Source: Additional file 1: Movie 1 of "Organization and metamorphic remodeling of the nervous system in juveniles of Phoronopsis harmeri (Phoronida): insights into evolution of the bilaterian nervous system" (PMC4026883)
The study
The authors follow larvae of the marine worm-like phoronid P. harmeri, collected by plankton net in Vostok Bay (Sea of Japan), through metamorphosis into 3- and 10-day-old juveniles, using live light microscopy, electron microscopy and antibody staining of the nervous system.

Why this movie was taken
It gives the whole-animal view of the start of metamorphosis. It is a time-lapse of a live animal, apparently unstained and bright on a dark background, in a single panel. No labels, clock or scale bar are visible in the frames supplied; the frame interval is not stated. View and magnification may change during the movie. The competent larva has three regions: a hood (preoral lobe), a collar region with tentacles, and a trunk with a ciliated telotroch; it also has a metasomal sac and larval blood masses. Live animals were photographed with a Panasonic DMC-TZ10 camera on a binocular microscope; whether this camera made the movie is not stated.

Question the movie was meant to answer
How do the shape, movements, body regions and internal contents of the animal change, if at all, as metamorphosis begins?

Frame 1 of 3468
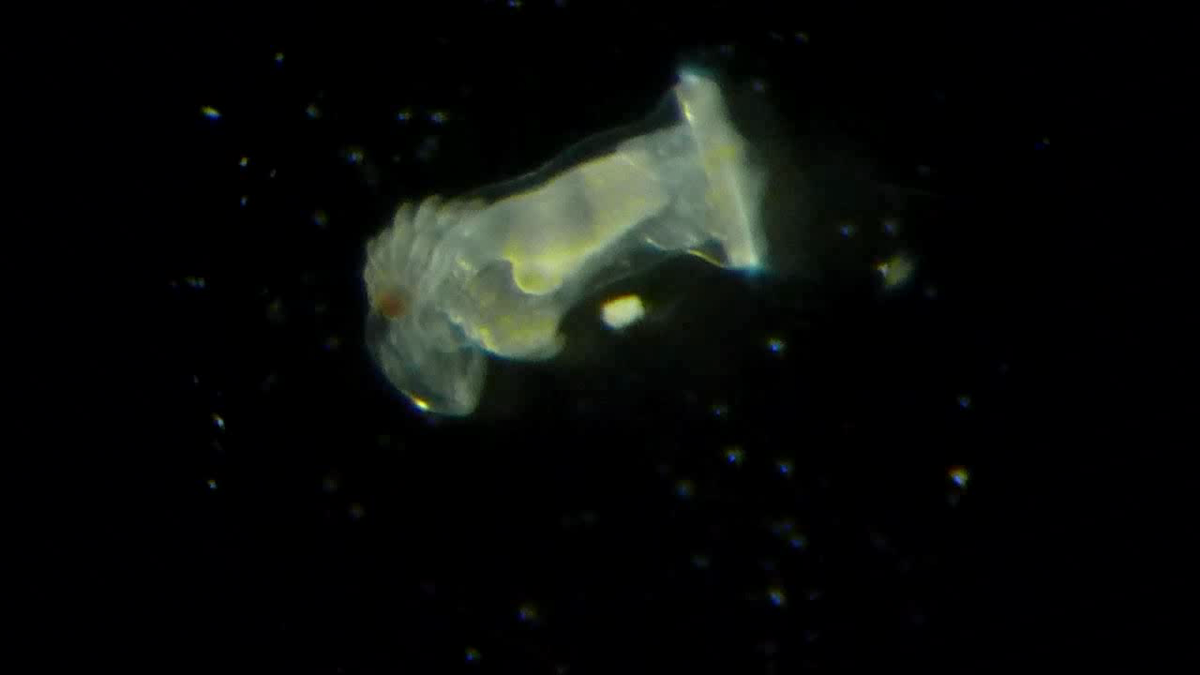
The animal is a competent actinotroch, the planktonic larva of a phoronid, still built for swimming and feeding. Cilia on the telotroch at the rear of the trunk normally drive swimming, while the ciliated tentacles capture food and the hood covers the mouth and carries the apical organ. Inside, the gut runs nearly straight to an anus within the telotroch. The metasomal sac, an inpocketing of the ventral body wall that opens beneath the tentacles, is the future juvenile trunk. In this species, muscular contraction is reported to evert it in about 3 to 5 minutes, pulling the gut into a U as the larval axis shortens (PMC3658900, PMC4618516). The movie asks how far this larva follows that course.

At this moment the larval plan is intact: the telotroch is a broad, complete ring, the trunk is extended, and the dense, pigmented stomach runs along it inside transparent body wall, leading to a paler midgut near the telotroch. The tentacles fan out behind a hood bent sharply to one side, and a compact pigmented spot in the collar region is probably a blood mass, coloured by haemoglobin-bearing cells. A stubby, ribbed lobe beside the collar is most likely a group of tentacles seen obliquely, with no sign yet of an everted sac. One still image cannot show whether the hood's bend is a contraction or a passing posture.

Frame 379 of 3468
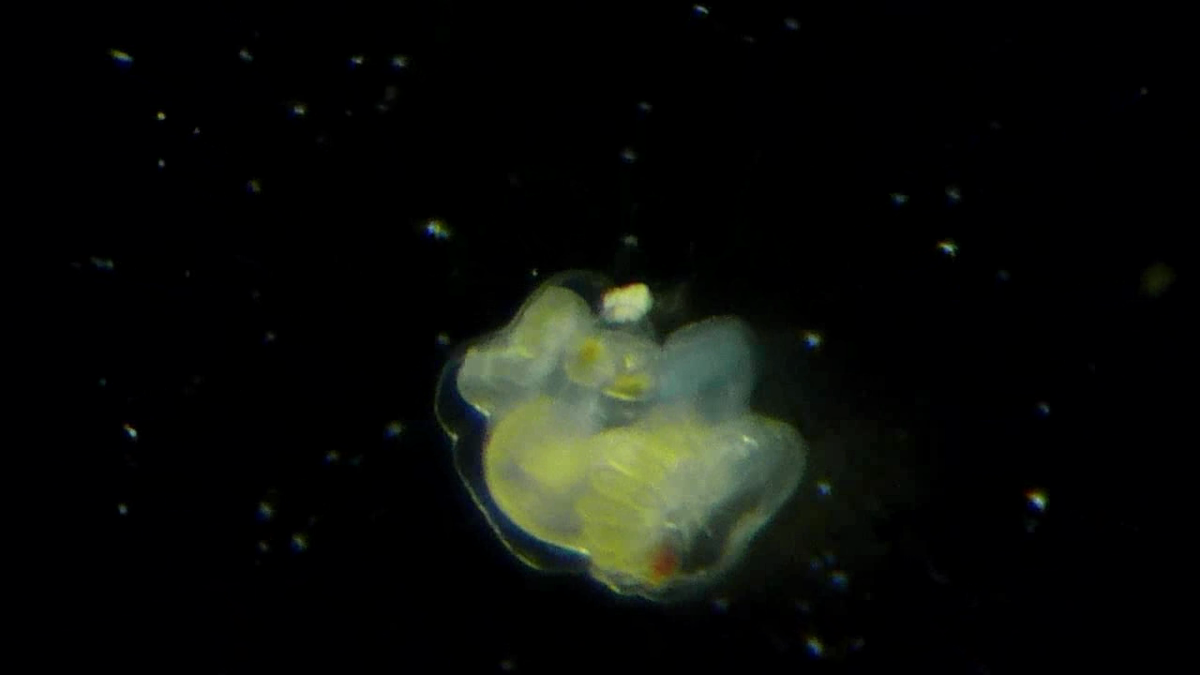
The larva has begun metamorphosis with a strong contraction. The trunk curls into a C within the first hundred frames, then folds compactly, bringing the telotroch end close to the hood and tentacles, and the fold persists as the animal tumbles. In this species the hood depressors and trunk retractors contract and shorten the larva two- to threefold (PMC3658900), and they are the likely cause here.

The telotroch is still a flat ring as the bending starts, then rolls up and sinks into the hind body as two rounded pale lobes inside clear wall, with a few long cilia projecting beside it. The swimming organ is being pulled in rather than shed, probably with help from the telotroch constrictor reported to hold it inside the body. Transparent wall stands away from the stomach on the outer curve, as expected if the trunk shortens around fluid-filled cavities.

From about frame 205 a pale lump appears on the inner side of the fold, between hood and telotroch, and by about frame 265 it is a smooth, unpigmented lobe. This is the side beneath the tentacles where the metasomal sac opens, so it is most likely the sac starting to evert under pressure from the squeezed body fluid. Two pigment patches, probably gut contents, lie between it and the telotroch. The blood mass remains compact beside the hood base.

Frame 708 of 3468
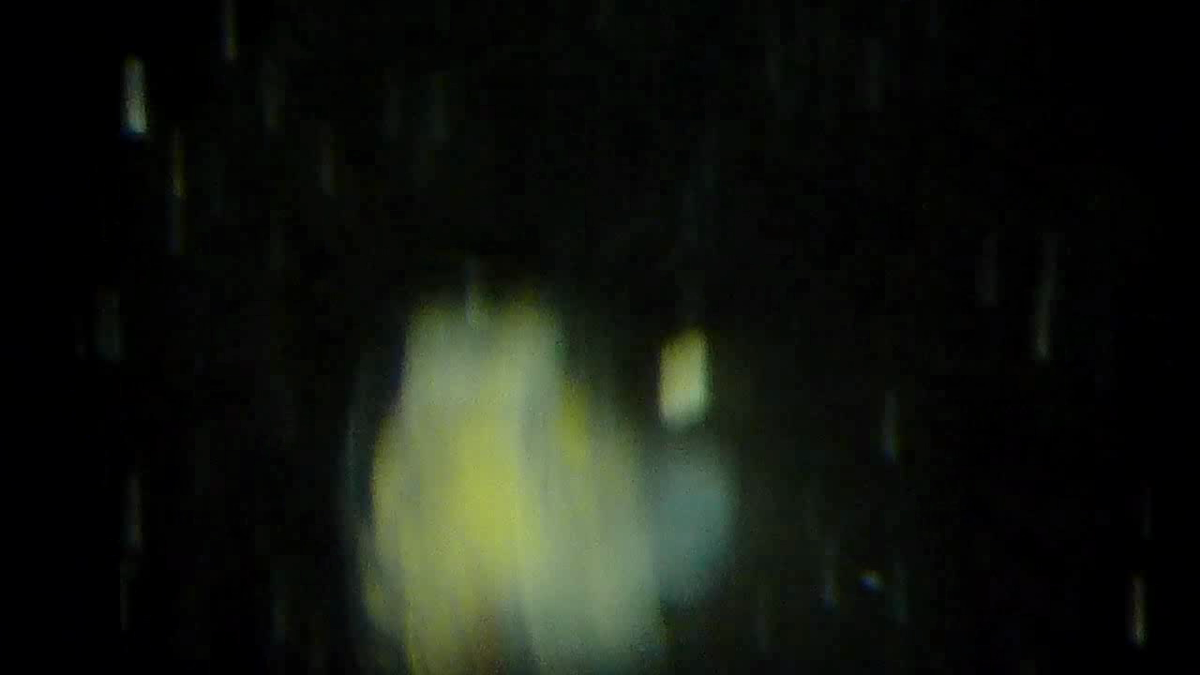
The larva holds its tight fold instead of springing back straight, so sustained muscle contraction is probably keeping the trunk short. It also turns almost a full circle as one piece. Tentacle cilia, or telotroch cilia still exposed, are the likely drivers, perhaps with some muscle effort, although no beat can be resolved. The clear space around the curved gut persists, consistent with a trunk shortened around its body cavities, and the telotroch stays folded inside the hind end as two pale lobes.

The turn brings the tentacles into clearer view as short fingers beside the blood mass, and a second reddish patch appears next to the first at some angles. Both stay compact in the collar; neither tentacle loss nor blood redistribution is evident.

The pale lobe stays attached on the inner side of the fold. It is distinct from the hood on one side and from the telotroch on the other at most angles, so it is most likely the metasomal sac at an early stage of eversion. Its outline varies from rounded to pointed to blunt without steadily lengthening, so eversion seems to have paused or slowed while the contraction is held. By the end everything is streaked by camera or stage movement, including the surrounding particles, so the animal's stretched look is not juvenile trunk elongation.

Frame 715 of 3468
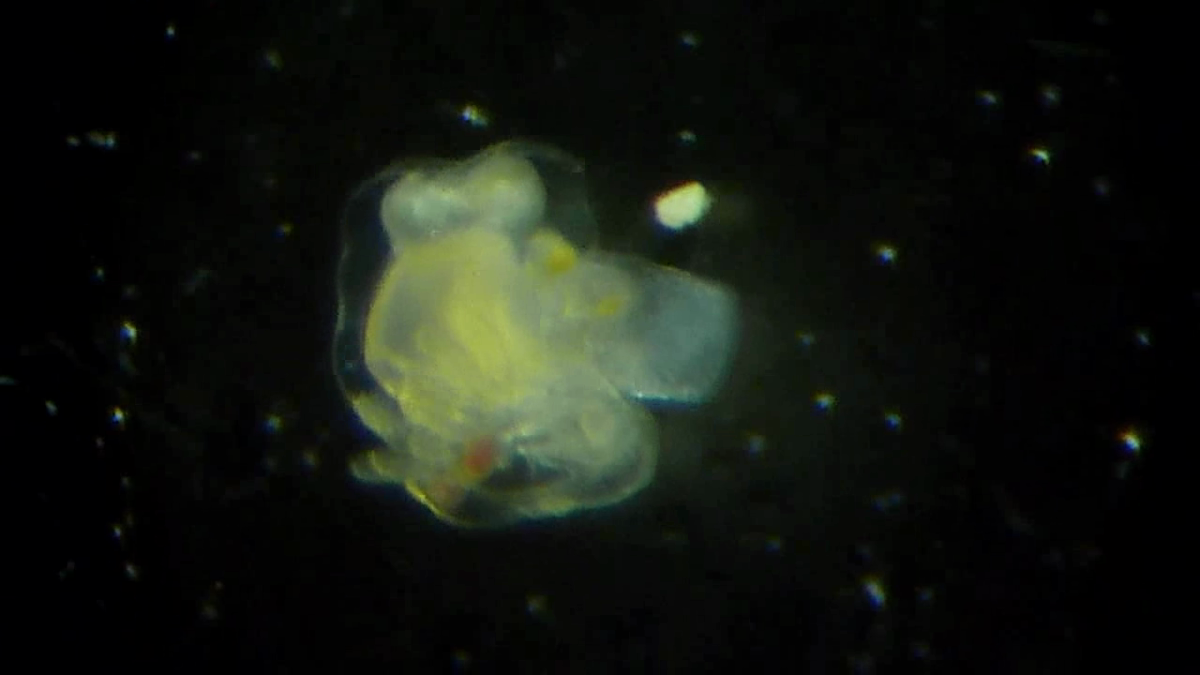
The larva is still tightly folded and whole: once the camera or stage movement stops, the same body plan reappears, so these few frames probably record no metamorphic step. Sustained contraction of the larval muscles remains the likeliest reason the body stays bent, with clear space still separating the transparent wall from the stomach.

The sharper view shows how the parts are arranged. The pale lobe ends bluntly, is translucent and carries no ciliary ring, and it leaves the body between the hood and the hind end, as an everting metasomal sac should. Two pigment patches lie near its base. In this species a ventral mesentery ties the gut to the sac (PMC4618516), so these are probably gut contents beginning to be drawn toward it. The two rounded pale masses at the far bend of the trunk, inside the body wall, are most likely the folded, pulled-in telotroch.

Short tentacles remain near the hood. The main blood mass stays compact, with a fainter reddish patch beside it, probably a second mass, so the blood shows no clear sign of having spread.

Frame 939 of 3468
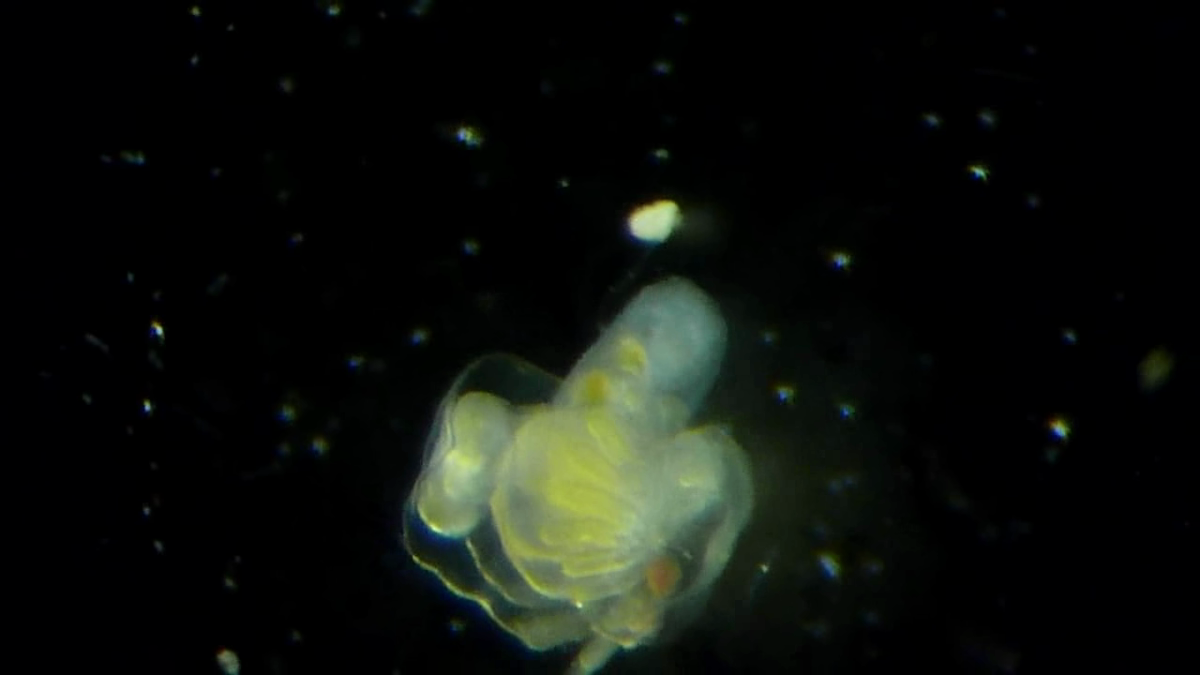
The larva is still everting its metasomal sac, with parts now moving relative to one another. The pale lobe first pulls in or foreshortens, becoming stubby mid-interval, then swings away from the rest of the body and projects as a narrower, rounded finger. The two pigment patches now lie along the projecting part, so gut is probably being drawn into it by the mesentery that joins gut and sac. Pressure in the squeezed trunk coelom and local muscle contraction probably drive this, though a changing viewing angle contributes.

The outer body wall becomes scalloped, as expected if muscles shorten the body faster than its thin epidermis can shrink. Finger-like ridges fanning across the stomach converge toward the collar near the blood mass; they are most likely tentacles lying over it, although folds of the stomach wall could add to them.

The two pale masses stay inside the hind wall, as expected of a telotroch held within the body. The main blood mass remains compact, and some tentacles are still visible at the edge of the collar.

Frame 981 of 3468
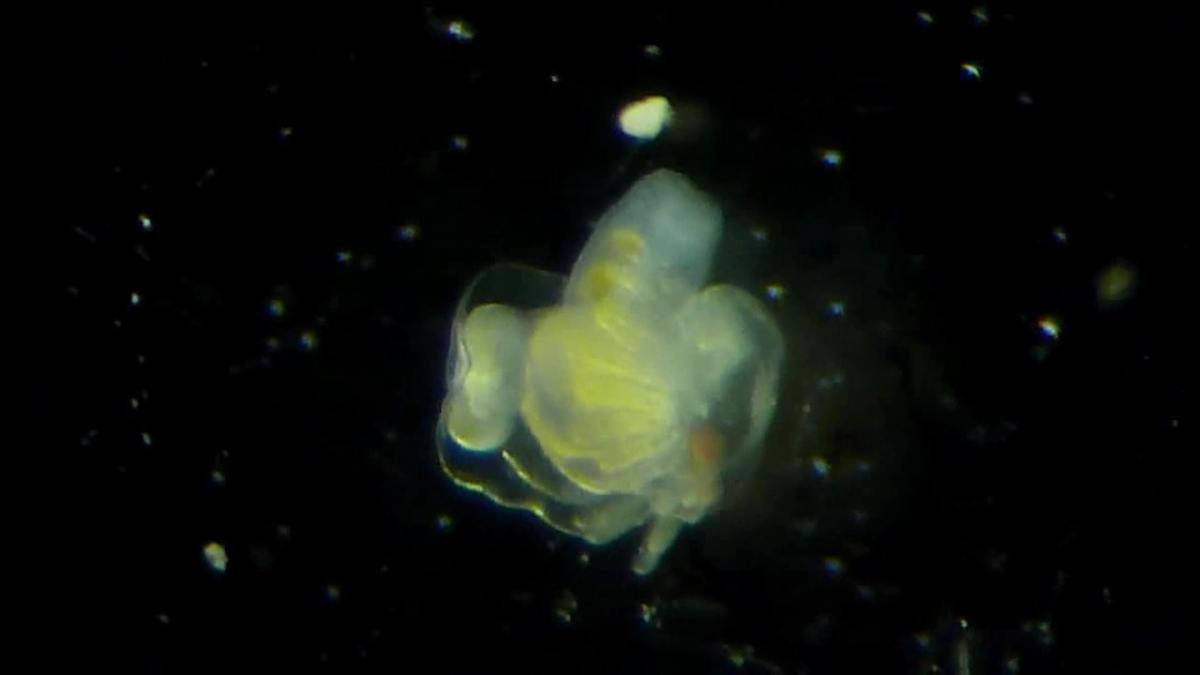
The larva changes only modestly: it stays tightly shortened and pivots slowly. The stomach, blood mass and outer wall swing together relative to nearby particles while the pale lobe's tip hardly moves, so this looks like the body turning almost as one piece on the lobe, driven by cilia, muscle or both. The larger early jump includes the particles and comes from the view moving.

The lobe's rounded end becomes narrower and more angular without clearly lengthening. It carries no ciliary ring, and it keeps its two pigment patches, so it is still best read as the metasomal sac, with gut at its base. Eversion therefore does not advance steadily; local contraction of the sac wall or a changed angle could explain the new tip shape.

The two pale masses, probably the pulled-in telotroch, remain inside the scalloped wall, and tentacles still fan across the stomach. A single tentacle projects beside the collar. A second, fainter reddish patch near its base supports a second blood mass; neither visibly spreads, so I see no sign that larval blood has begun redistributing. The mid-interval haziness is defocus, not tissue breakdown.

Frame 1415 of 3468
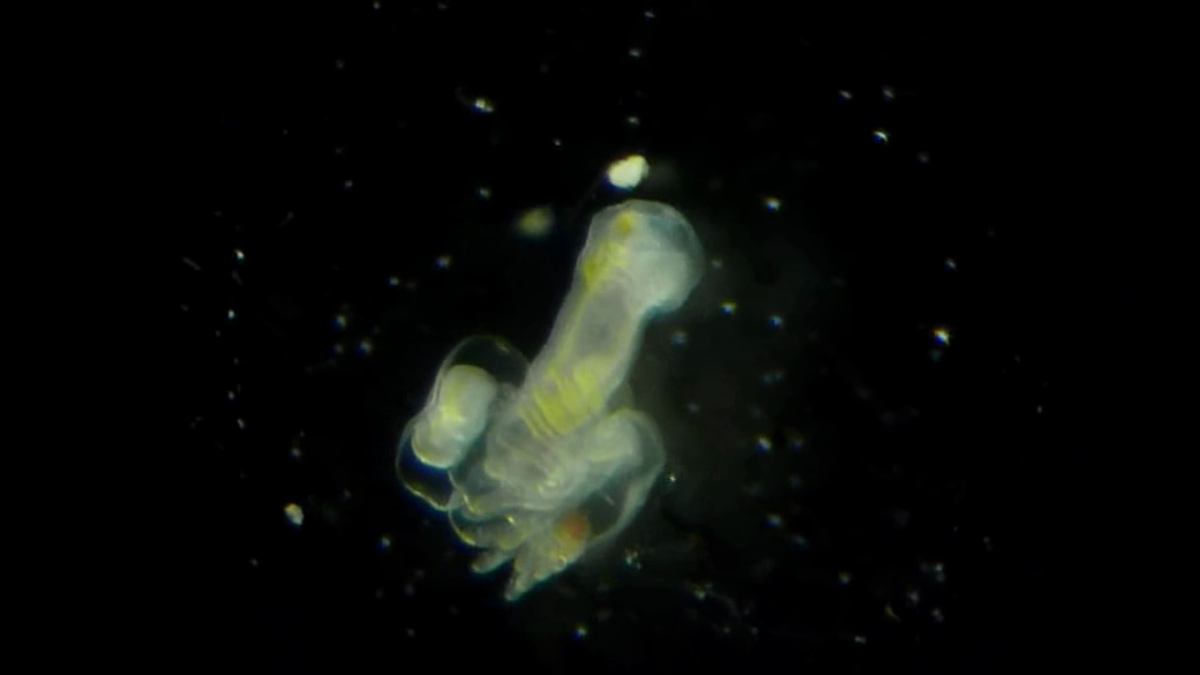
The larva is now pushing out the juvenile trunk: the metasomal sac roughly doubles in length relative to the surrounding particles (the view also zooms out), becoming a slender column with a swollen, rounded tip. It first only bends and changes shape at its tip, then lengthens fastest mid-interval and slows. Before it lengthens, folded wall shows inside the tip and the end is briefly notched, as expected if the last part of the sac is still turned in.

The gut moves with it. The bulging stomach narrows and its pigmented contents shift into the column's base, while the smaller pigment patches end up beside the tip. The patches entered first, so they probably mark midgut at the leading bend of the loop, with the stomach following. Contraction of the larval body and pressure in the trunk coelom probably drive this, as reported for this species (PMC3658900).

The regular pleats over the stomach at the column's base are tentacles lying across it. The two pale masses stay outside the column, in the clear hind wall, as expected of a telotroch held inside the shrunken larval trunk. Tentacles and the compact blood mass remain at the collar.

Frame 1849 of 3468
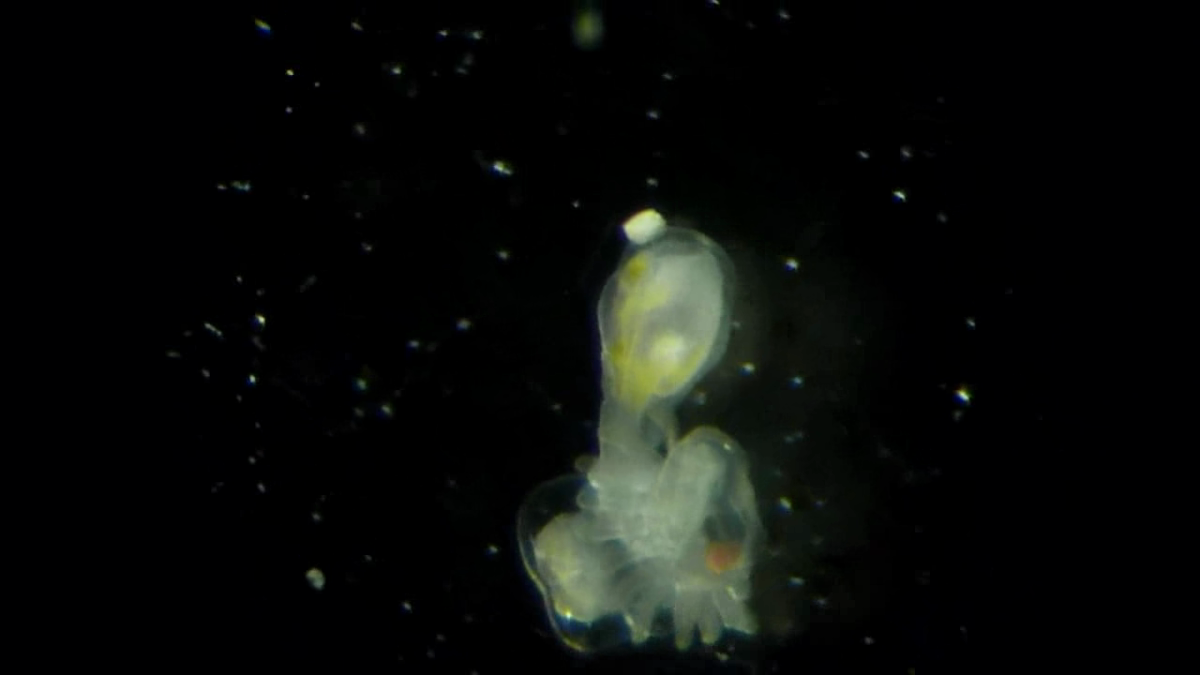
The juvenile trunk completes its outgrowth and draws the gut away from the collar. At first the stomach's pigmented contents pull out of the column's base toward its tip. Around frame 1630 a crumpled, translucent cap starts to push out of the tip on a short stalk, then opens and smooths into a clear dome by about frame 1740. It is probably the last fold of the metasomal sac turning out, although a puckering tip wall squeezed by fluid could look similar.

In a quick late step, the slender column becomes an oval bulb on a narrow, almost pigment-free neck, with little gain in overall length. Circular muscle in the neck probably squeezes fluid and gut into the bulb. In this species the end of the everted sac is a flexible ampulla that repeatedly widens and narrows (PMC4618516). Inside it, the patch-bearing strand runs along the side facing the hind tissue, and the broad, pale stomach along the side facing the hood. This is the layout expected of a U-shaped gut running from mouth to anus, though a continuous bend cannot be traced.

Around the neck the tentacles spread into separate fingers. The blood mass stays compact, without visible spread toward the bulb. The telotroch masses remain outside the trunk, and no larval part is visibly shed or swallowed.

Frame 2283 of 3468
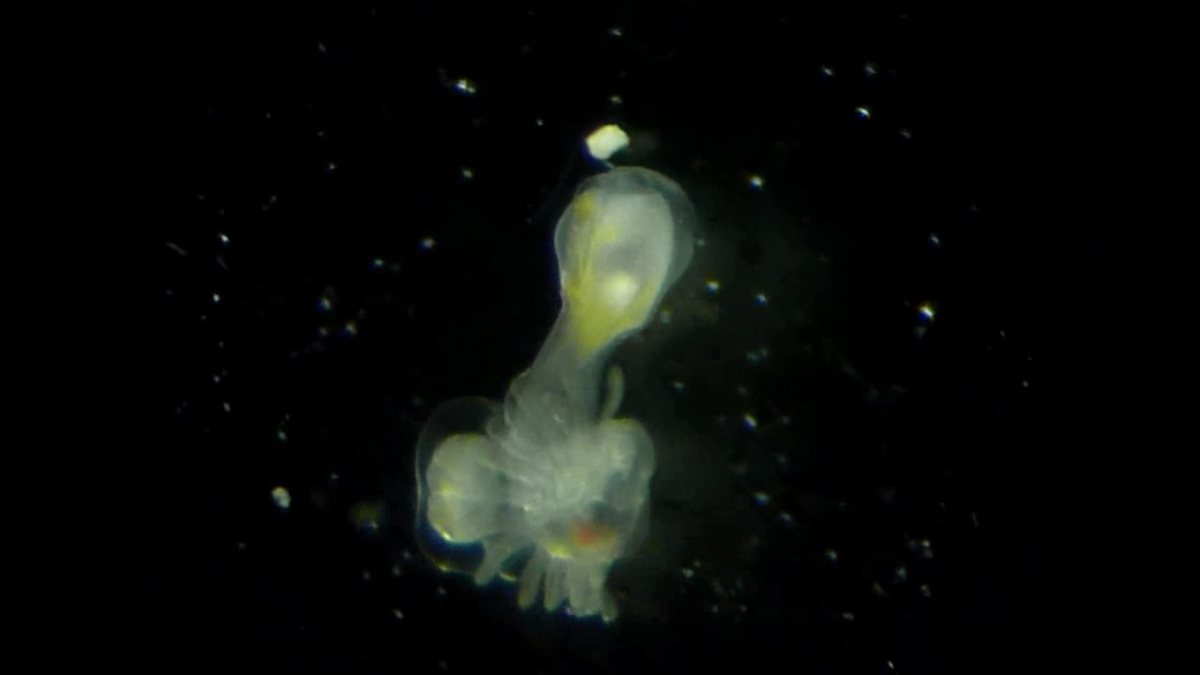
The juvenile trunk is working as a muscular, fluid-filled tube. Its bulb relaxes into a longer column, rounds up, straightens and becomes a bulb again, with little net lengthening. Circular and longitudinal muscles probably alternate against trapped coelomic fluid. Such repeated widening and narrowing is how the terminal ampulla of this species is described, and it is thought to let the juvenile dig into sediment (PMC4618516).

When the column is most stretched, a strand with two pigment patches and a paler mass lie side by side within it, converging in pale tissue near the tip. This fits two limbs of a gut loop, although no lumen can be followed round the bend. Most pigmented gut stays in this trunk throughout.

The collar end swings to one side and back while the tip stays near a stationary particle, which may simply lie beside it. Tentacles splay and shift around the neck. Beside them, the twin pale masses look like a thick folded band within clear tissue, most likely the pulled-in telotroch inside the remains of the larval trunk. The blood mass looks broader and less even at the end; rotation exposing a second mass could explain this without redistribution.

